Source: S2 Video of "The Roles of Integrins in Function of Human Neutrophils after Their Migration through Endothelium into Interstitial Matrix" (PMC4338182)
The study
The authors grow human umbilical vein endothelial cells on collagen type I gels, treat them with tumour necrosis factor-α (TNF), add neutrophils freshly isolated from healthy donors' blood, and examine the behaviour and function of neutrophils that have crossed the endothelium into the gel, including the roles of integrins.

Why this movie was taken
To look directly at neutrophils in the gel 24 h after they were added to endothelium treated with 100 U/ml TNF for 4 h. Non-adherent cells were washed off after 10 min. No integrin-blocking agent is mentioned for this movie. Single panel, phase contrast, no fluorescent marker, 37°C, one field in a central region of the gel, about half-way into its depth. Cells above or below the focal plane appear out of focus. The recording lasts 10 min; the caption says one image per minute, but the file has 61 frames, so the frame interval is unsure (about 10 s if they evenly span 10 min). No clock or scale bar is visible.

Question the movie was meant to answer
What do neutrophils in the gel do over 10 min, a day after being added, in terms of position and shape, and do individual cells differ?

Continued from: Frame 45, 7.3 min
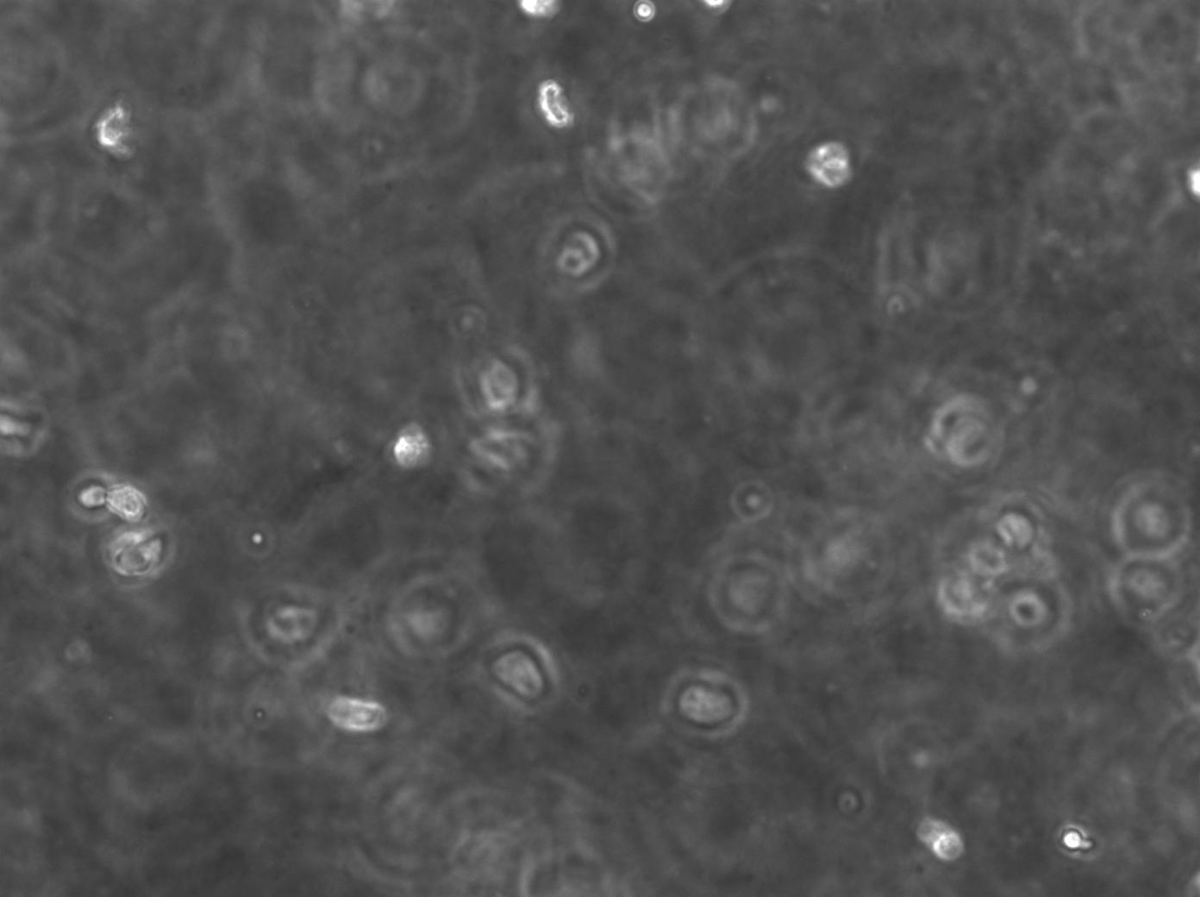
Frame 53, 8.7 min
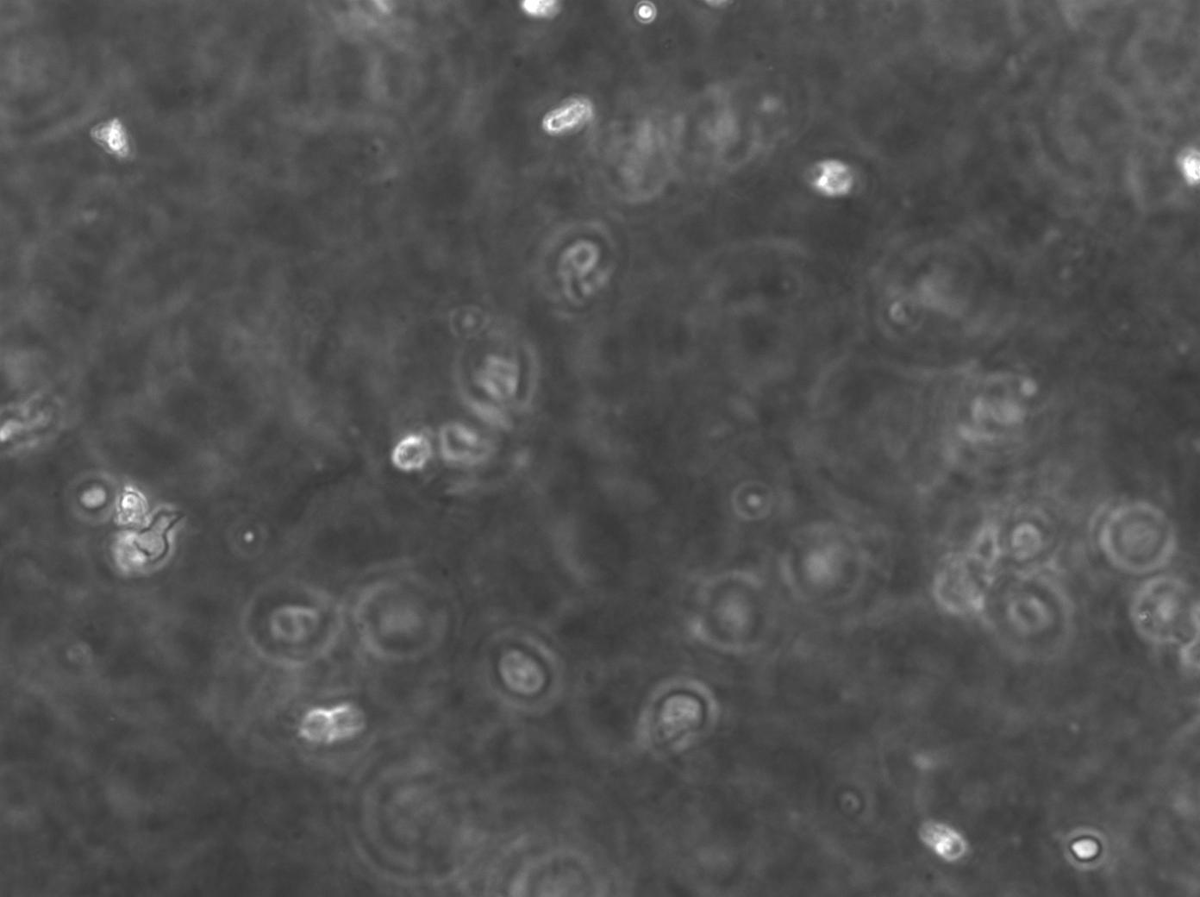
Neutrophils are still crawling by repeated contraction and re-extension, and the lower-left cell shows the whole cycle. Its rod shortens within about 30 s, stays compact briefly, then opens into a two-lobed body displaced by more than half a cell length, back over ground it crossed earlier. Rear contraction by myosin followed by a new front, built by actin or pressure, would explain this reversal. The top cell swings its long axis through the horizontal as a new front replaces the old one, and the lower-right cell draws in its tail and rounds up, slipping back slightly. The lower-centre cell continues its advance by about another half cell length.

In the left cluster, a dark-edged cell comes into focus over the blurred round one and sends out a branched arm. It is probably the cell that moved onto the round cell at about 5 min, now returning to the focal plane, and not an arm of the round cell itself. The small round body stays behind as its larger neighbour pulls completely away, so the two are separate objects by now; a small separate cell or a shed fragment would both fit.

Near the centre, the lower defocused body slides up to the compact turning cell while the upper one briefly elongates and stays put. This independent movement again shows two cells.

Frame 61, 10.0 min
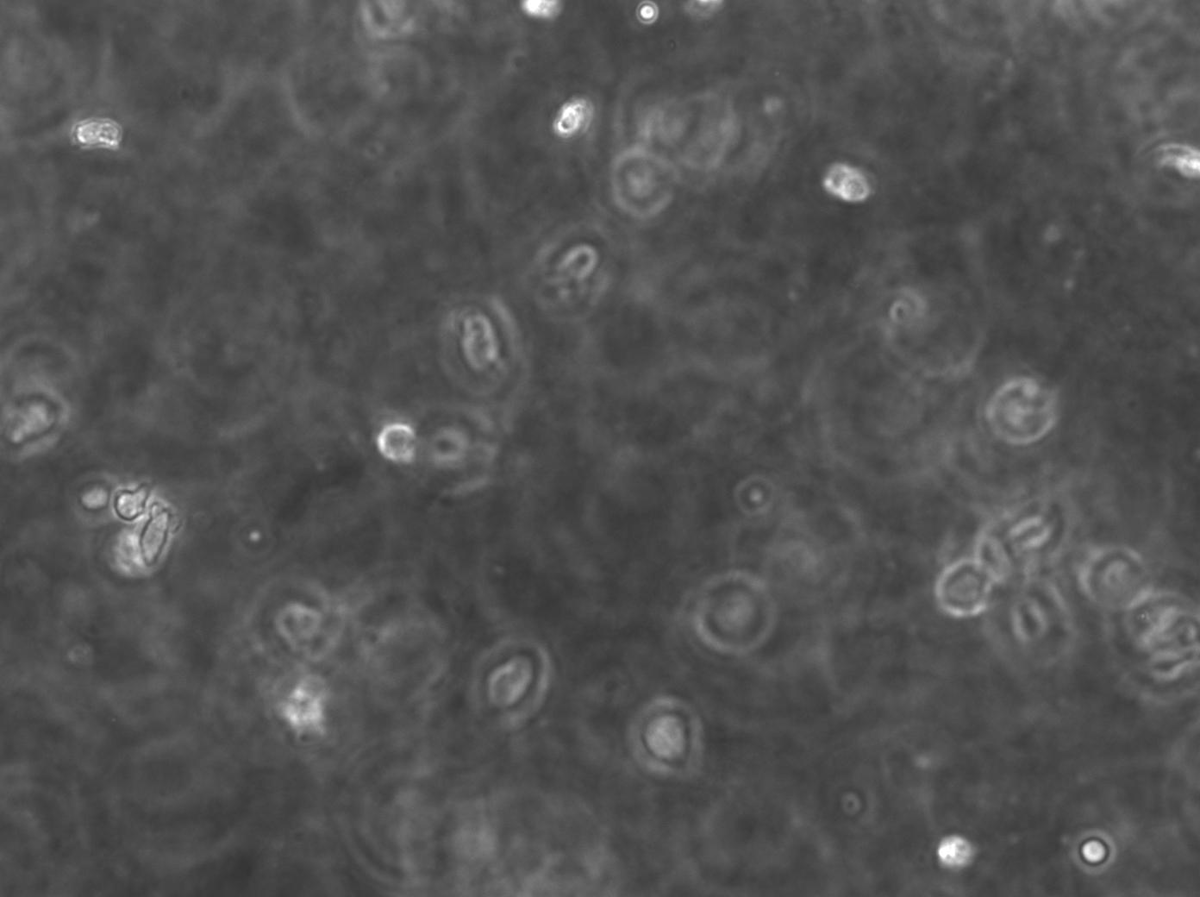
A day after entering the gel, these neutrophils are still motile, and the last interval again shows fronts forming faster than most cells travel. The turning cell left of centre pushes out a rounded lobe, becomes two-lobed as its contents pass through the waist, and gathers into the new lobe within about 30 s, advancing roughly half a cell length. A bleb or actin-driven front, followed by rear contraction, would explain this. The lower-left cell loses its two lobes, sprouts short projections and gathers about two-thirds of a cell length further back along its earlier path. The lower-centre cell lengthens, then gathers most of a cell length onward, while the upper-left cell re-extends into a blunt rod. The top cell shortens instead, so cycles remain unsynchronised.

In the left cluster, the focused cell draws in its branched arm and becomes a closed spindle lying over the blurred round cell, then raises small prongs at one end. Its outline closes without the round cell changing, so these are two cells. The small round body beside them stays put.

Over ten minutes, then, cells differ mainly in activity and persistence: nearly all reshape, and short steps add up to real travel in some cells but cancel in others. Integrin dependence cannot be judged here.

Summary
Neutrophils that crossed TNF-activated endothelium crawl and reshape within collagen as cells with competing fronts. They probably push forward by actin assembly or pressure-driven blebs and recover by myosin contraction, though the movie shows only outlines. Early on (0–2 min), branched, two-lobed and compact forms interconvert, and the three-pronged lower-centre cell becomes oval. Some cells already step in this period, and a full extend-and-gather step is clear by 2.8 min. Several cells contract at 4.8 min, then protrude again out of step with one another.

Short steps can accumulate. The two-lobed cell first seen beside a ringed neighbour at left travels about three and a half cell lengths by about 7 min, most of it in the first 4 min, then rounds up and stalls. A defocused cell near the middle travels about two cell lengths by 4.8 min and comes to overlap another. The lower-centre cell makes little net progress for 5 min, then shifts about two lengths by 10 min. Fixed particles drift only about a fifth of a cell length, so gel drift cannot explain this. Times assume about 10 s per frame. If these cells are about 10 µm wide, the fastest then averages roughly 5 µm/min, close to rates reported for human neutrophils in collagen (PMC4320071); one-minute intervals would make it unusually slow.

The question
A day after being added, most neutrophils in focus repeatedly change shape, and many change position, but individuals differ strongly. Among eight followed, the greatest distance from the start ranges from about one to three and a half cell lengths. The bottom-right cell shifts less than a cell length in the first 2 min and then only reshapes; the upper-right cell moves out about a cell length and returns partway. The lower-right cell stays round and in place until about 4.7 min, is displaced with a tail at 7.3 min, and is round again by 10.0 min, so roundness does not by itself mark a dead cell. The round cell below the left cluster shows no clear movement of its own; it looks irregular from about 5 min because another cell overlaps it.

The movie answers clearly that position and shape change and that cells differ. It answers only partly how much, because depth movement, overlaps, one field and uncertain timing prevent reliable speeds or proportions. In the same study's 48 h movie, most cells keep their outline from minute to minute and only a few still branch, so the activity here is not simply an imaging effect; one field at each time cannot establish the rate of decline.

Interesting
1. Some cells seem to backtrack. The lower-left cell advances about two cell lengths by 5–6 min and has returned about two-thirds of the way by 10.0 min. It may be reusing a collagen channel, or polarity may flip without a stable gradient. I am fairly sure of the reversal, not of its cause. Three-dimensional tracking with collagen reflection imaging, with and without an imposed chemokine gradient, could test this.

2. The lower-right cell switches from rest to movement and back, and once in focus it is clearly smaller than its neighbours. This could be intermittent stimulation, a late stage of ageing or a motile fragment. I am fairly sure of the switch, but it is one cell. Hours of imaging with calcium, DNA and annexin V reporters could separate these.

3. A small round body in the left cluster lies at the same spot from the first frames to the last, apart from drift, and neighbouring neutrophils repeatedly cover it and move off. The apparent two-lobed cells there are therefore probably cells passing over a fixed object, which could be an apoptotic body, a shed fragment or a small resting cell; they might be sampling it, or simply sharing a path. I am fairly sure of the fixed position, not of its identity, since it is hidden while covered. Membrane and DNA dyes with confocal stacks would show whether it is ever connected to a neighbour and contains a nucleus.

